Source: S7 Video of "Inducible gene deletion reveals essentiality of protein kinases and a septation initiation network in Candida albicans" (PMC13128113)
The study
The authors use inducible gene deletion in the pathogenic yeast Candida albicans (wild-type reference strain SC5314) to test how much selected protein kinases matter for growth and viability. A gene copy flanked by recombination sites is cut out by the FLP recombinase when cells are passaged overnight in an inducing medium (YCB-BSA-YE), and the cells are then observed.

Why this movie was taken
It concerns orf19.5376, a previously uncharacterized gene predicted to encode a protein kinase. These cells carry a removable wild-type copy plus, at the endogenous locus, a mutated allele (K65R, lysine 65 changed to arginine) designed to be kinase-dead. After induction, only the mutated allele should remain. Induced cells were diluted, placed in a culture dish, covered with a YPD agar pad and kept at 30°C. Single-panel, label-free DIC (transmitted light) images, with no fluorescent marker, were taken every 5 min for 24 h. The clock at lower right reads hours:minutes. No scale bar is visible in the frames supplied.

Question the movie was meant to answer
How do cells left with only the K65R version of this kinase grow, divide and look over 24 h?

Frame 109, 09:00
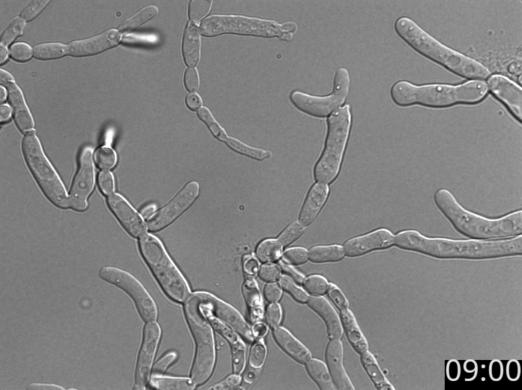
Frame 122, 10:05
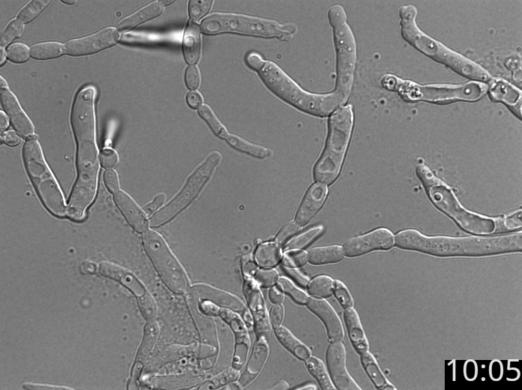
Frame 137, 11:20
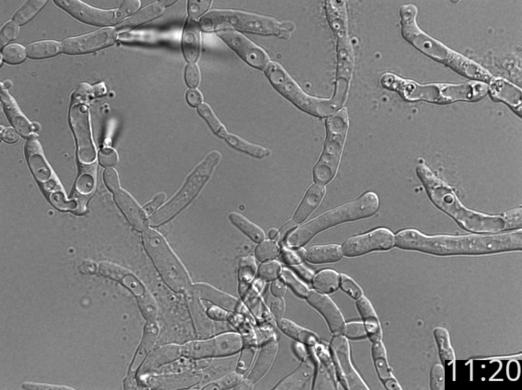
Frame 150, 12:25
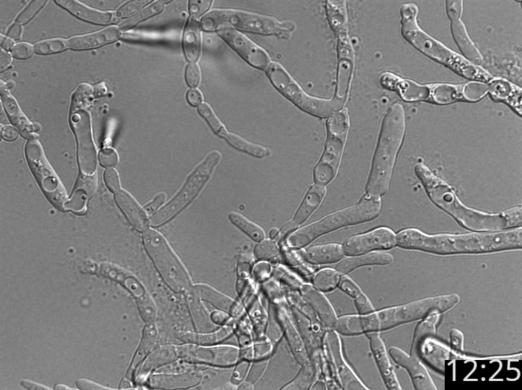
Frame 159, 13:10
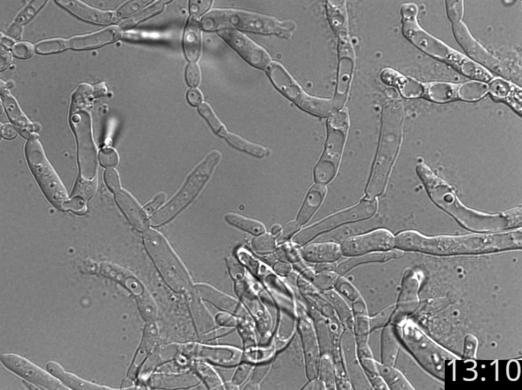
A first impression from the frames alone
Cells often collapse within minutes of having a young bud at the tip, while growth is still vigorous. In the frames, elongated cells start or carry a small tip bud, then shrink, pale or crumple within one 5-minute interval, sometimes with granular material beside the tip. The background predicts a growth or viability defect, not a failure tied to a morphogenetic step. It is known that budding requires local wall softening and new wall delivery. My inference is that the K65R lineage fails to protect the freshly remodelled wall against turgor, so death may be a cost of growth. A caution: these cells bud so often that collapse near a bud would sometimes happen by chance.

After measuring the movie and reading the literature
Mutant yeast often burst soon after budding
In this one movie of Candida cells left with a kinase-dead Elm1-like kinase, 10 of 11 collapses with a visible tip came within about 15 minutes of a new bud appearing, but why the cells fail was not tested and two other movies of the same gene support the link only partly.

The tests that would show why these cells die (osmotic rescue, fast dye entry, wall staining, a cytoplasm marker across necks) cannot be run on this label-free movie. What can be judged is timing.

Cells of Candida albicans left with only the K65R form of the orf19.5376 kinase grow as branching chains of ever longer cells, and many die abruptly. The first reader proposed that death closely follows the appearance of a young tip bud. In this movie, 10 of 11 collapses with a visible tip came within 15 minutes of bud emergence, typically 10. All six of the reader's sites are real collapses and five fit; the first had a bud about 25 minutes old. Surviving tips bud about every 70 minutes, so about one in four would fit by chance. Ten of 11 is unlikely by chance, and 10 of 13 remains so if two ambiguous cases count against it. The strength is overstated, because six of the 11 were picked out for having buds, scoring was not blind and buds come in waves. Among the five I found myself all fit, but with every unscorable collapse counted against them it is five of nine, which is borderline.

Most buds are harmless: roughly 17 early emergences gave one death, and even later about 14 survived against 9-10 deaths. Image correlation supports the collapses but does not separate them cleanly from vigorous growth in two of six survivors.

Debris lies beside the new tip in about five of 11 events, most clearly at 12:40. At least three involve several compartments at once. The paper reports misplaced septal chitin in the null and septin at tips in the auxin strain. A weak restarting tip and unsealed necks would fit, but both are inference. A shared cell-cycle clock or septum rupture remains a serious rival; one chain shows a bright body at a junction just before lysis.

The link is not established for the gene in general. In the null and auxin movies only two of six roughly scorable collapses clearly fit, two are ambiguous and two do not. The control showed no collapse in sampled frames; another kinase mutant has at least two collapses without a new tip bud.

The paper reports eventual lysis and shows stills of this movie (S7 Fig), but I found no statement on its timing. Lysis with a small bud is known in baker's yeast wsc1 zygotes, with osmotic rescue. This is a new case of a known kind.

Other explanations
1. Chance, because buds are frequent. For: about a quarter of tip time carries a young bud, chains have several tips, six of 11 cases were preselected, and S3/S8 give 2 clear fits of 6. Against: 10/11 in S7, and 5/5 among my own cases (5/9 at worst, P about 0.05). About 0.12.
2. Shared cell-cycle trigger: mitosis or failed septation kills and bud emergence only marks that clock. For: buds come in waves (f82-87, f97-103, f112-118) and collapses fall with them; septation is defective; a bright body at a junction f117-118 just before the founder chain lysed. Against: debris beside the new tip in about 5 of 11. About 0.25; cannot be excluded with DIC at 5 min.
3. General decline (nutrients, light, agar). Against: dying cells were growing in the preceding frames; the S5 control grows without collapse on sampled frames. About 0.05.
4. Focus or display artefact. Against: permanent local change, expelled debris, stable background. Below 0.02.
5. Contact with debris or dead hyphae: possible for f159 and f277, not most.

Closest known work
Nearest, opened in passages: PMC8703914. S. cerevisiae wsc1 zygotes lyse generally with a small bud, during bud emergence; death is suppressed by osmotic support. Same kind of event; differs in species, gene (wall-integrity sensor) and in having a tested rescue. Left as new here: the timing count in C. albicans cells lacking active Elm1-like kinase, in one movie.
PMC13128113 (source, opened): same movie; eventual lysis, septation defects, septin at tips; no bud-timed lysis found.
PMC12884456 (opened, passages): caspofungin lyses hyphal tips in A. fumigatus and causes unsalvageable lysis in C. albicans hyphae; drug-driven, not tied to bud age.
PMC7299981 (abstract only): C. glabrata elm1 deletion is obtained alive, elongated, with thicker wall and more chitin.
PMC13557712, PMC3343086 (abstracts only): Elm1 in septin stability and cytokinesis in S. cerevisiae.

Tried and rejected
Automatic change detection gave 1031 hits dominated by growth and motion; not used for counting. Region texture (SD) falls in some collapses and rises in others. Correlation drops do not cleanly separate dying from surviving tips: survivors dip to 0.51 and 0.40, and some dying cells are low for two or three frames. The fan was mis-dated at f188; the step is f187. The vertical tip at f99-101 looked collapsed at f100 but recovered and grew two branches, so it counts as a survivor. The reader's first example has an older bud, about 25 min. Tests for the cause could not be run. S3/S8 counts went against a general claim, which was narrowed to this movie. Two searches on Pkc1 and small-budded lysis found no open paper closer than the wsc1 study.

